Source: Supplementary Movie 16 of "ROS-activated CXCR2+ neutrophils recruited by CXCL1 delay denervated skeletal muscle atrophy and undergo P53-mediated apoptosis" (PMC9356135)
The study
The authors cut the sciatic nerve on one side in mice, removing a 0.5 cm piece, and study neutrophils and blood vessels in the gastrocnemius, the calf muscle that loses its nerve supply but is not itself injured. They image the exposed muscle in living mice under isoflurane with a spinning-disk confocal microscope (10x or 25x objective; which one was used here is not stated).

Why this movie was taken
It is one of a series made at set times from 0 h to 14 days after denervation to examine the muscle's blood vessels. This one is 14 days after, labelled Den-14d. Green is FITC-albumin, a fluorescent blood-borne tracer given intravenously after denervation. Single panel, only green visible; neutrophil and vessel-wall labels are not shown. Mouse strain for this movie is not stated (probably wild-type C57BL/6). The frame interval, total duration and moment of tracer injection relative to the first frame are not given, and no clock is printed. Scale bar 10 µm.

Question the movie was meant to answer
How does the albumin tracer behave in and around the vessels of the muscle at this time after denervation?

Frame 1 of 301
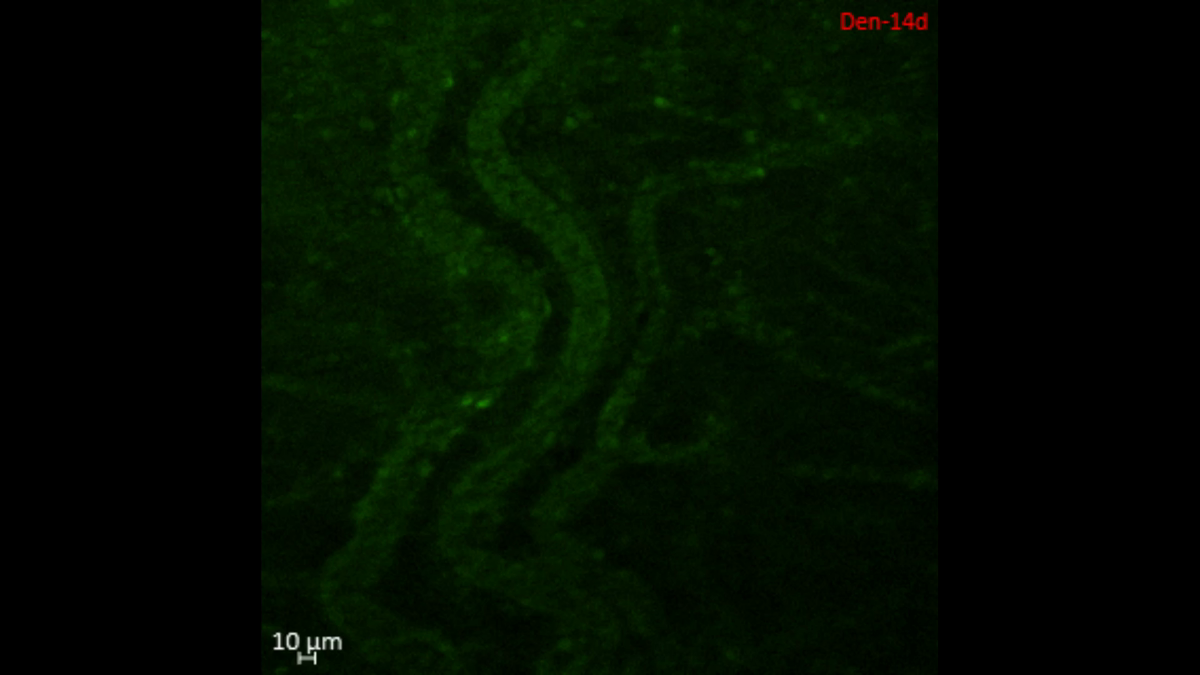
The gastrocnemius here lost its sciatic nerve supply 14 days ago, and its microvessels are already carrying FITC-albumin in the first frame. Three winding vessels run side by side, the middle one roughly 20 µm across by the scale bar. That is too wide for capillaries, so they are probably arterioles and venules, although nothing here shows flow direction or wall type. A side branch leaves the narrowest vessel, and faint thin lines nearby may be capillaries along muscle fibres.

Endothelial junctions and the glycocalyx normally hold back most albumin, which keeps plasma oncotic pressure high and lets only a little protein cross. When junctions loosen, as in inflamed venules in other tissues, albumin escapes and haze builds up outside the wall. The movie tests whether this barrier holds two weeks after denervation.

For now, the middle vessel retains tracer well: its lumen is evenly filled and dark tissue lies along much of its edge. The left vessel has blurred margins and haze beside it, which could be earlier leakage or vessel lying out of focus. Scattered bright spots may be cells that took up albumin, or autofluorescence. The signal is weak overall, and one frame cannot separate leakage from background; a rise outside the walls over time would.

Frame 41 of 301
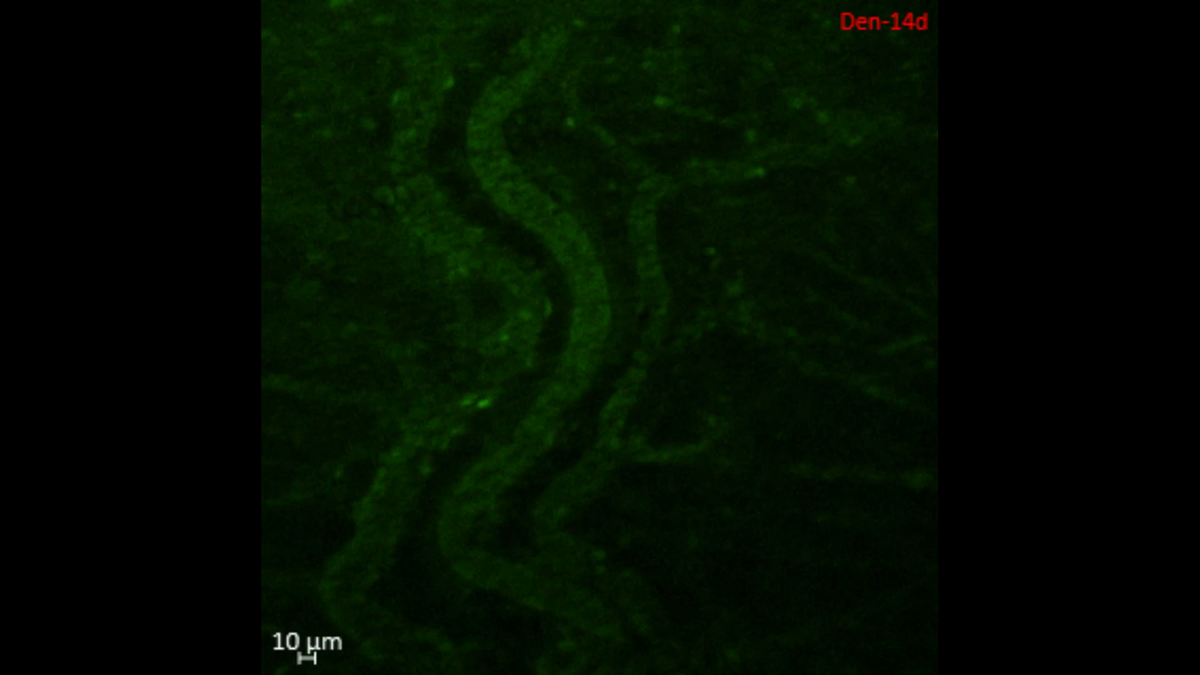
The vessel walls are still holding albumin in over this interval. The dark tissue between the left and middle vessels stays dark, and the middle vessel keeps its sharp edge and width, so no new leak shows here. The haze beside the left vessel does not grow either, which fits old tracer or out-of-focus vessel better than fast ongoing escape.

Whether blood is moving cannot be read yet. The dark flecks in the middle vessel look like red cells excluding tracer, but most keep the same places from frame to frame, as firmly as structures in the surrounding tissue. They therefore probably belong to the vessel wall or to tissue lying over it. Fast blood would blur its own red cells within each exposure, so a fixed pattern does not by itself mean stalled flow. The narrow vessel brightens by about a fifth near frame 8, then falls back to its starting level, perhaps from changing red-cell content or a small focus shift.

A thin side vessel joining the top of the narrow vessel becomes visible late in the interval. Plasma may have entered a poorly perfused capillary, but a slight focus change could also reveal it. The brightest spots stay put, so they are not free-flowing blood cells.

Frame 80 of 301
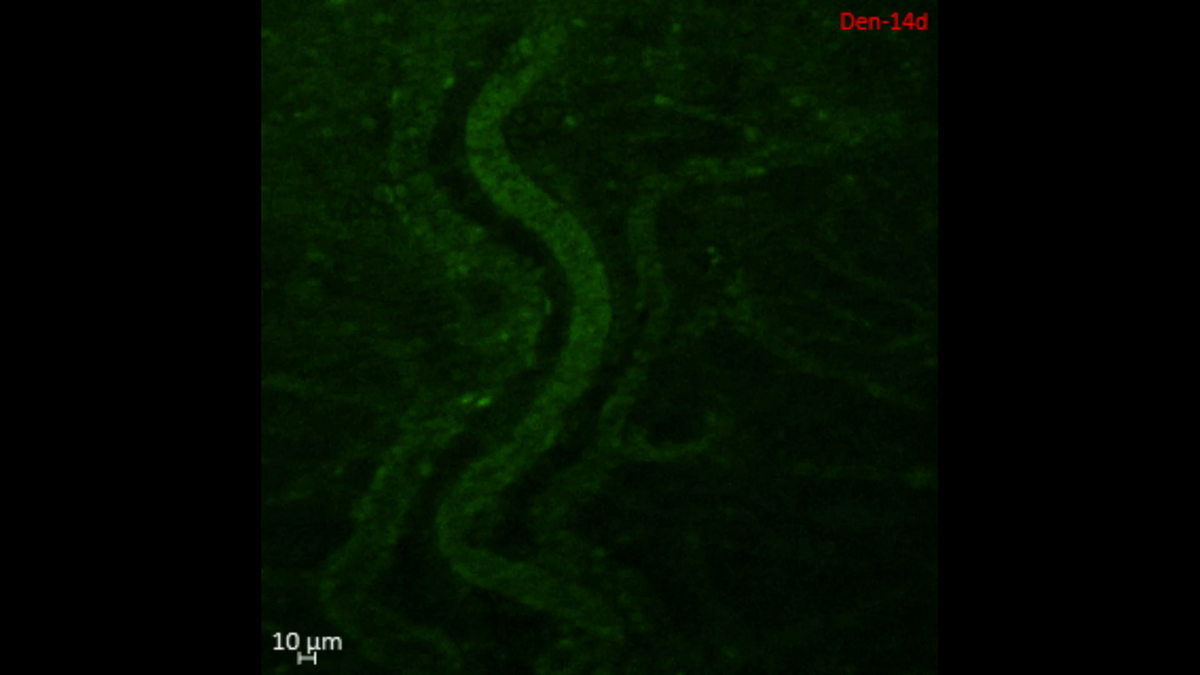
The vessel walls still hold albumin in: the dark tissue beside the middle vessel has not filled in, although its lumen is brighter by the end. If tracer were escaping quickly there, haze should gather along that edge. The vessel also keeps its width, so no constriction or dilation is evident.

The neighbouring vessels change the opposite way, with the left and narrow vessels fading, most clearly toward the end. Faint fibre-aligned lines in the surrounding muscle weaken too, so the tissue probably shifted slightly in depth, bringing the middle vessel closer to focus. Redistributed flow or red-cell content could contribute, but a loss of tracer from the blood would not brighten one vessel while dimming the others.

The thin vessel joining the top of the narrow one fades within the first part of the interval. Its brief appearance therefore does not establish lasting capillary recruitment; intermittent plasma flow or the depth shift could explain it.

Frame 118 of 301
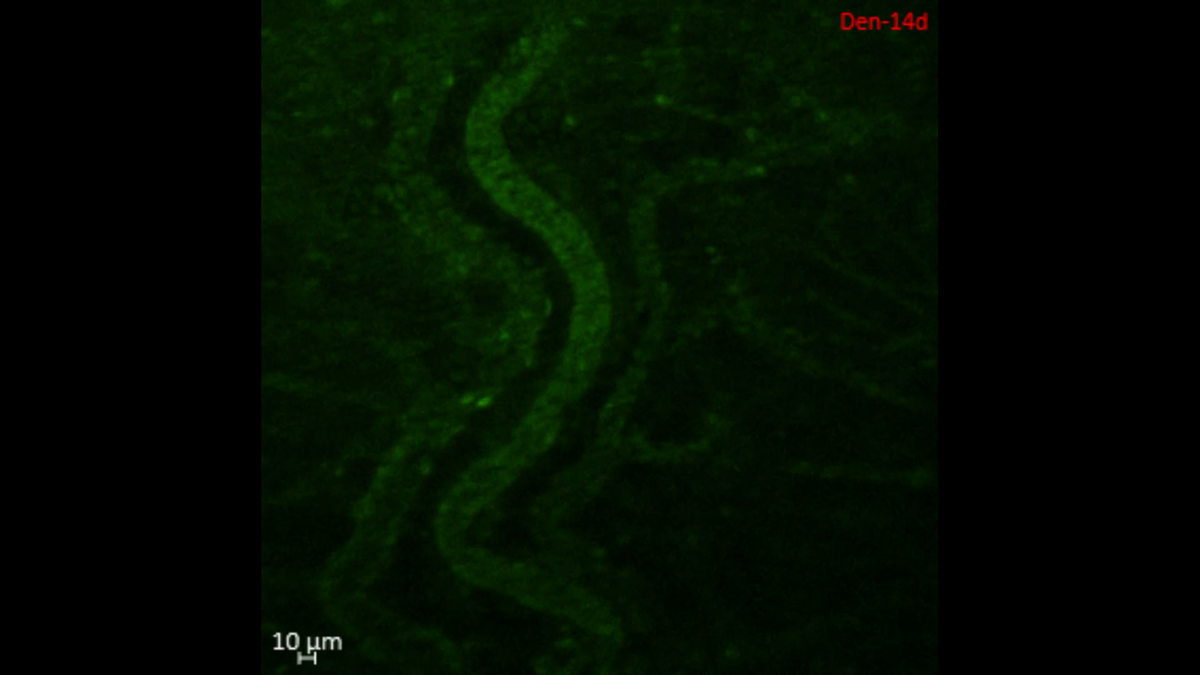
The vessels are in a steady state over this interval: the middle vessel stays filled with albumin at a similar brightness and width, and the haze beside the left vessel does not build up. Any escape here is too slow to see, or is matched by clearance, for example into lymphatics. Without a clock, a slow leak cannot be excluded.

The dark band between the left and middle vessels remains almost free of tracer. It follows the middle vessel's curves closely, so it probably includes the vessel wall and perivascular connective tissue. Albumin leaking from either vessel would have to cross this space, so its darkness is the best evidence that the nearby barrier is holding.

The paired bright spots by the left vessel still do not move, which fits resident or firmly attached cells, though without a cell marker they could be autofluorescent deposits.

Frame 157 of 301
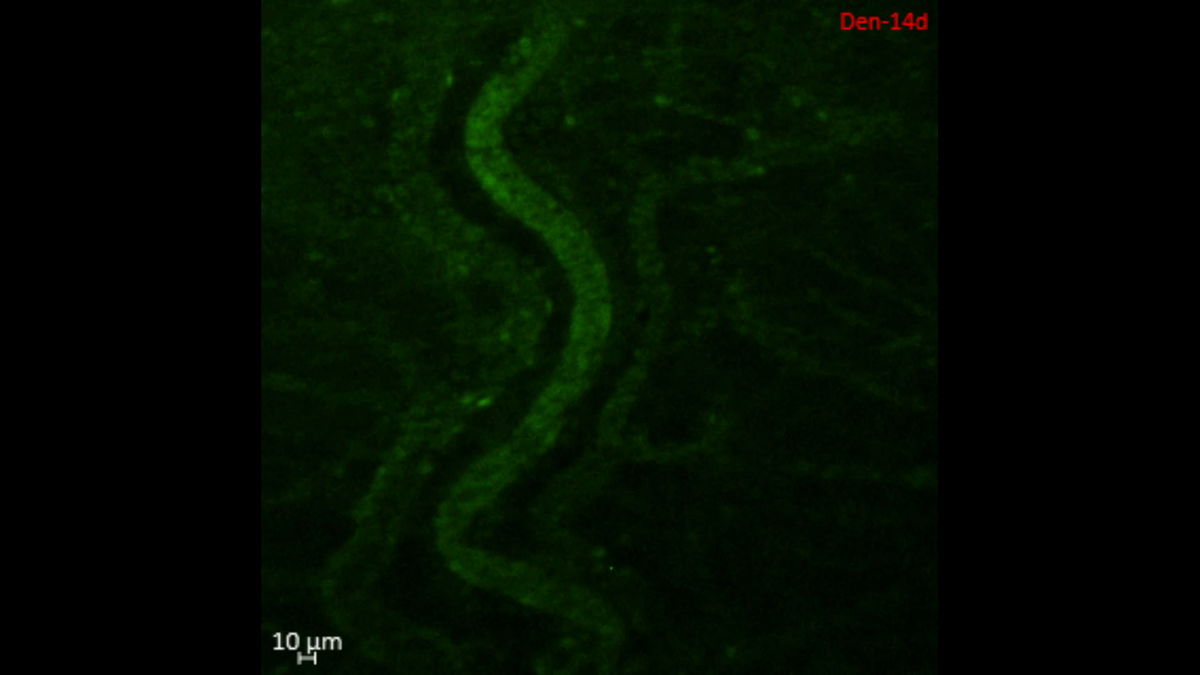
The middle vessel is still retaining albumin: the tissue along its edges stays dark even as its lumen brightens, and its width holds. A leaking wall would let tracer spread into that space.

The brightening includes a short surge near frame 140, but the upper lumen also ends the interval about a tenth brighter, so part of it lasts. The left vessel ends slightly dimmer. This continues the slow opposing trend noted around frame 80. The paired spots beside the left vessel also dim a little without moving. Stationary cells or deposits should not follow changes in blood flow, so a slow drift in depth is the likeliest cause of the lasting part; the short surge could instead reflect the blood itself.

Oblique streaks in the lower bend of the middle vessel keep their places across many frames. Red cells carried by flow would not, so the streaks probably belong to the wall, perhaps to mural cells wrapped around it, or to tissue over the vessel. They say nothing about flow direction or speed.

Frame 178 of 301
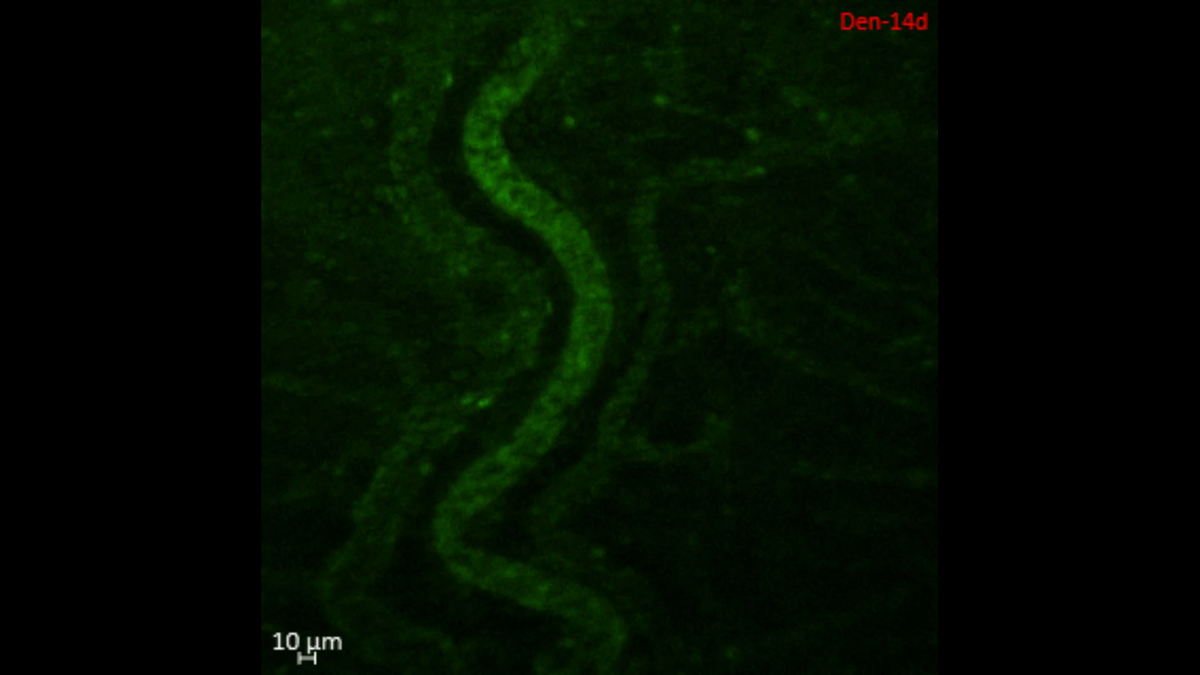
Blood in the middle vessel is moving, and it briefly slows enough for its cells to show, while the wall keeps albumin in. At frames 166 to 169 a coarse mottle of dark gaps and bright patches appears along the whole vessel; it has largely gone by frame 172 and returns in a different arrangement at frame 178. The left vessel and surrounding tissue show nothing similar, so a depth shift is an unlikely cause. Red cells exclude albumin, so they are probably the dark gaps in the labelled plasma. A stalled or clotted column should hold a fixed mottle, unlike this one.

Between frames 166 and 169 the mottle shifts by roughly 7 µm in the same sense along every part of the vessel, from the upper bend toward the lowest stretch. Blood therefore crept that way during the pause, although brief backflow against the usual direction cannot be excluded. At other times the cells are probably too fast to resolve, leaving only the fixed grain of the wall or overlying tissue. A breath or a pressure change could cause such slowing.

The dark band between the left and middle vessels has not filled and the middle vessel's width holds, so there is still no visible new leak.

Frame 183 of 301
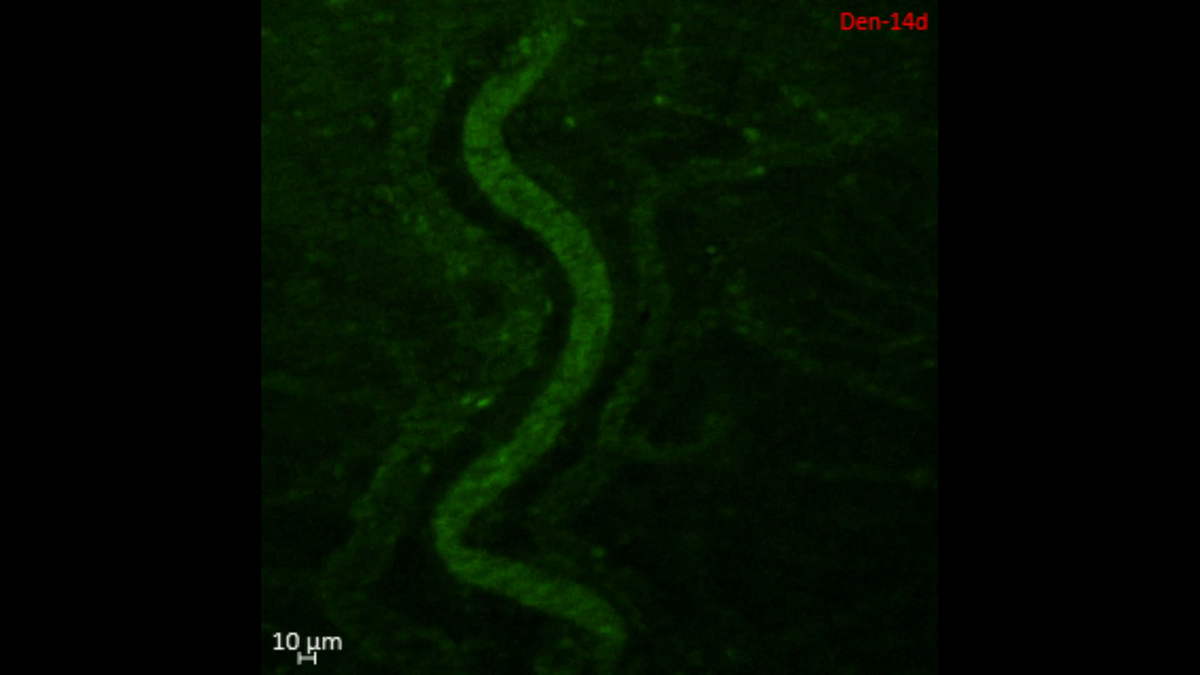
Blood in the middle vessel is probably moving fast enough again to blur its red cells. The coarse mottling at frame 178 is mostly gone by frame 181, the very next exposure, since each image fills about three frames, and what remains is the fixed grain and streaking of the wall or overlying tissue. Such quick loss of the pattern argues against a stalled or clotted column and supports intermittent slowing, perhaps with breathing. For comparison, blood in a 30 µm venule of mouse cremaster muscle ran at about 1.5 mm/s (PMC4059650), enough to smear cells in an exposure of tens of milliseconds.

As the mottle clears, the lumen brightens from its lower end only: the lowest stretch gains about a third and the lower bend about a quarter by frame 183, while the central part hardly changes and the upper lumen is no brighter. The neighbouring vessels do not change to match. Blood with more plasma and fewer red cells entering that end would do this; a local shift of the vessel in depth is the alternative. The middle vessel's width holds and the tissue beside it stays dark, so the brighter lumen is not accompanied by visible albumin escape.

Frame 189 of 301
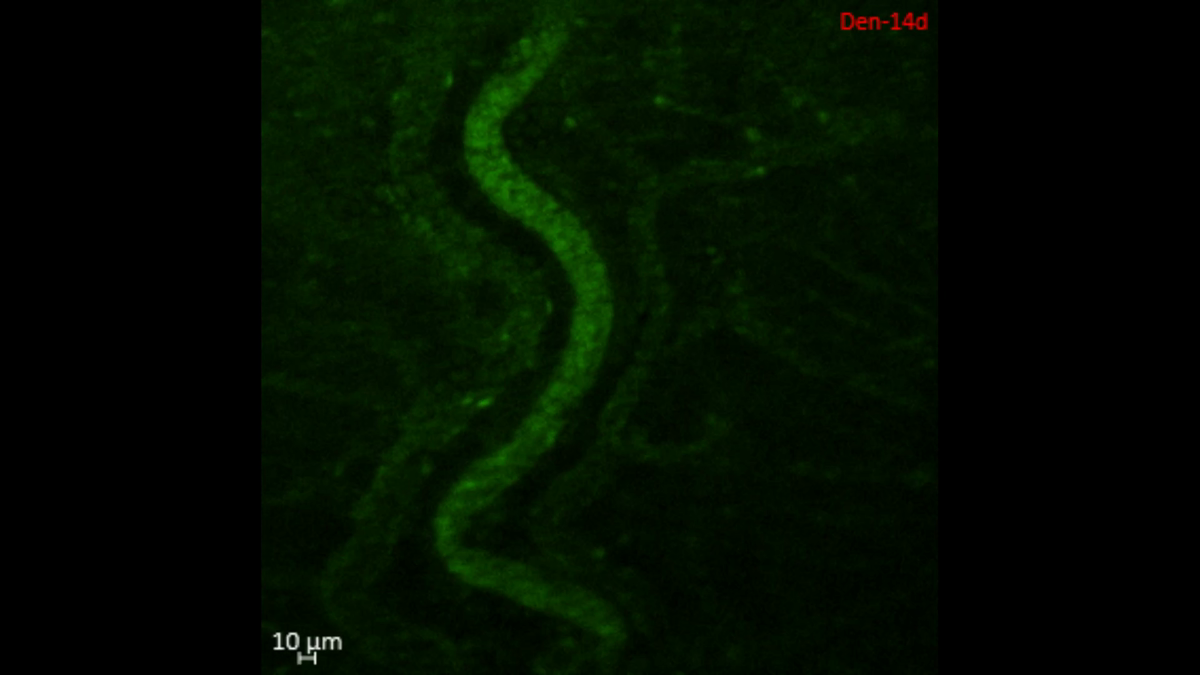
The brightening that began at the lower end of the middle vessel now reaches its upper half. The central part rises at frame 186 and the upper bend is brightest at frame 189, by when the lower bend is already fading. A front of plasma-rich blood moving up the vessel would give this order. That runs against the way the mottle drifted between frames 166 and 169, so either that drift was brief backflow during the pause, or the brightening is not carried by the blood. A shift of the whole field in depth fits poorly, because small fixed spots nearby do not sharpen or blur as the lumen changes.

The upper half looks grainier at frame 189, but its grain is the fixed pattern seen throughout, made more obvious by the brighter lumen. It is not the coarse, changing mottle of frames 166 to 178, so blood here need not have slowed again, and the smoother lowest stretch does not imply a different speed.

The upper lumen still has dark tissue along its edges and an unchanged width, so its wall shows no new albumin leak even at its brightest.

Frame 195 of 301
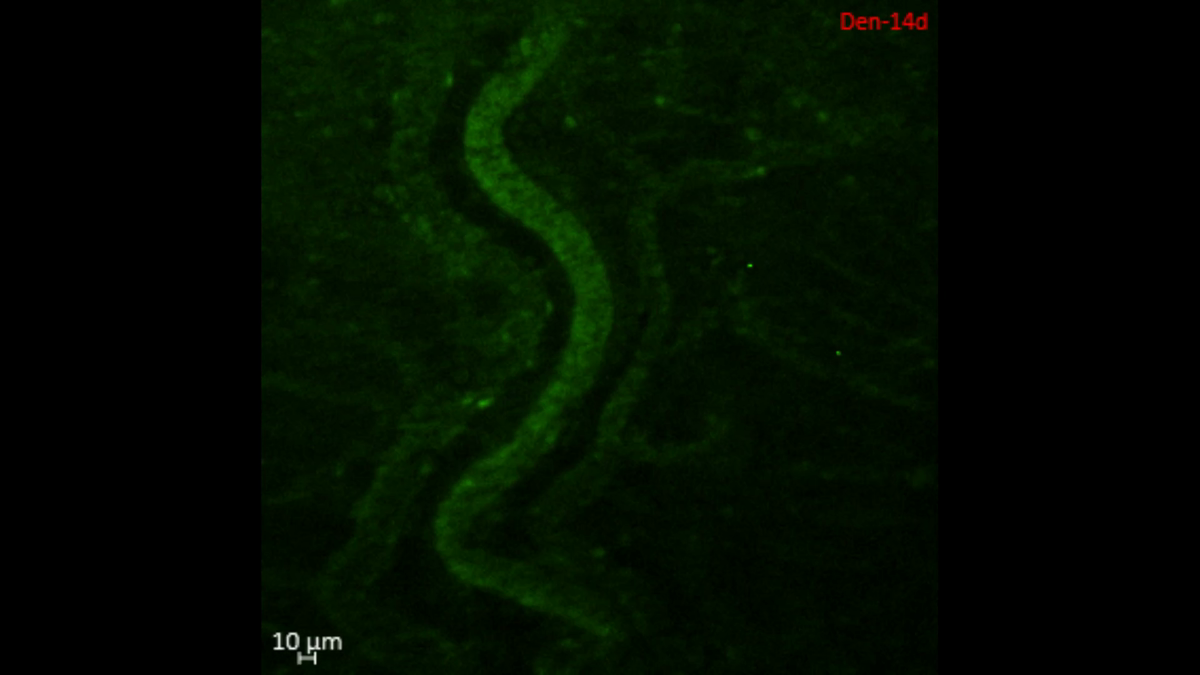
The middle vessel loses brightness without losing albumin to the tissue. Its lowest stretch dims first, by frame 192, and the central and upper lumen follow at frame 195, the same order in which they had brightened. The dark tissue along its walls gains no haze, as it should if the missing tracer had leaked out. The left and narrow vessels barely change, so general clearance of albumin from the blood does not fit. Nearby fixed spots also hold their contrast, which makes a field-wide depth shift unlikely; blood carrying more red cells and less labelled plasma is probably now filling this vessel.

The lowest stretch looks thinner by frame 195, but only because one side of its lumen dims while the other stays nearly as bright. A faint signal remains out to the original margin, so the wall has probably not drawn in. Two streams of blood with different red-cell content can run side by side in a small vessel without mixing; the focal plane cutting that margin locally is the other possibility.

Two pinpoints in the muscle at frame 195 are absent at frame 192 and far smaller than leukocytes, so they are not evidence of cells arriving.

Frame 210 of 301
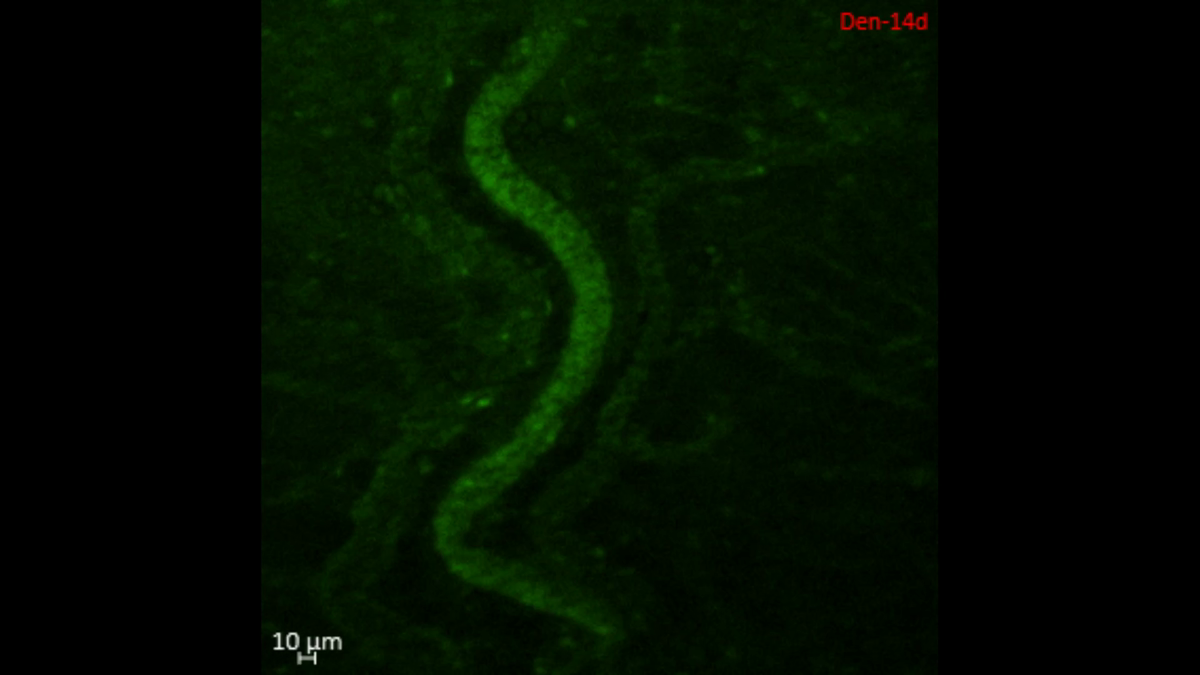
The middle vessel brightens again, and its wall still shows no new albumin leak. The lumen stays dim through about frame 204, its lowest stretch recovers by frame 207 with about a third more signal, and the central and upper parts follow one exposure later, at frame 210. The dark tissue on either side stays dark throughout. Tracer lost into the muscle would not return to the blood this quickly, so the earlier dimming was not leakage.

The lower-end-first order repeats that of frames 183 to 189, while the narrow and left vessels stay almost level. A change confined to this one vessel and travelling along it fits a varying mixture of plasma and red cells better than a tilt of the whole field. The dimmer side of the lowest stretch also refills at frame 207, as it would if a red-cell-rich stream along that side gave way to plasma. Brief constriction followed by relaxation is unlikely, because the brighter side stayed put. A fresh bolus of tracer is also unlikely, since it should brighten the other perfused vessels too.

The fine grain in the lumen keeps its fixed pattern, so it gives no flow direction.

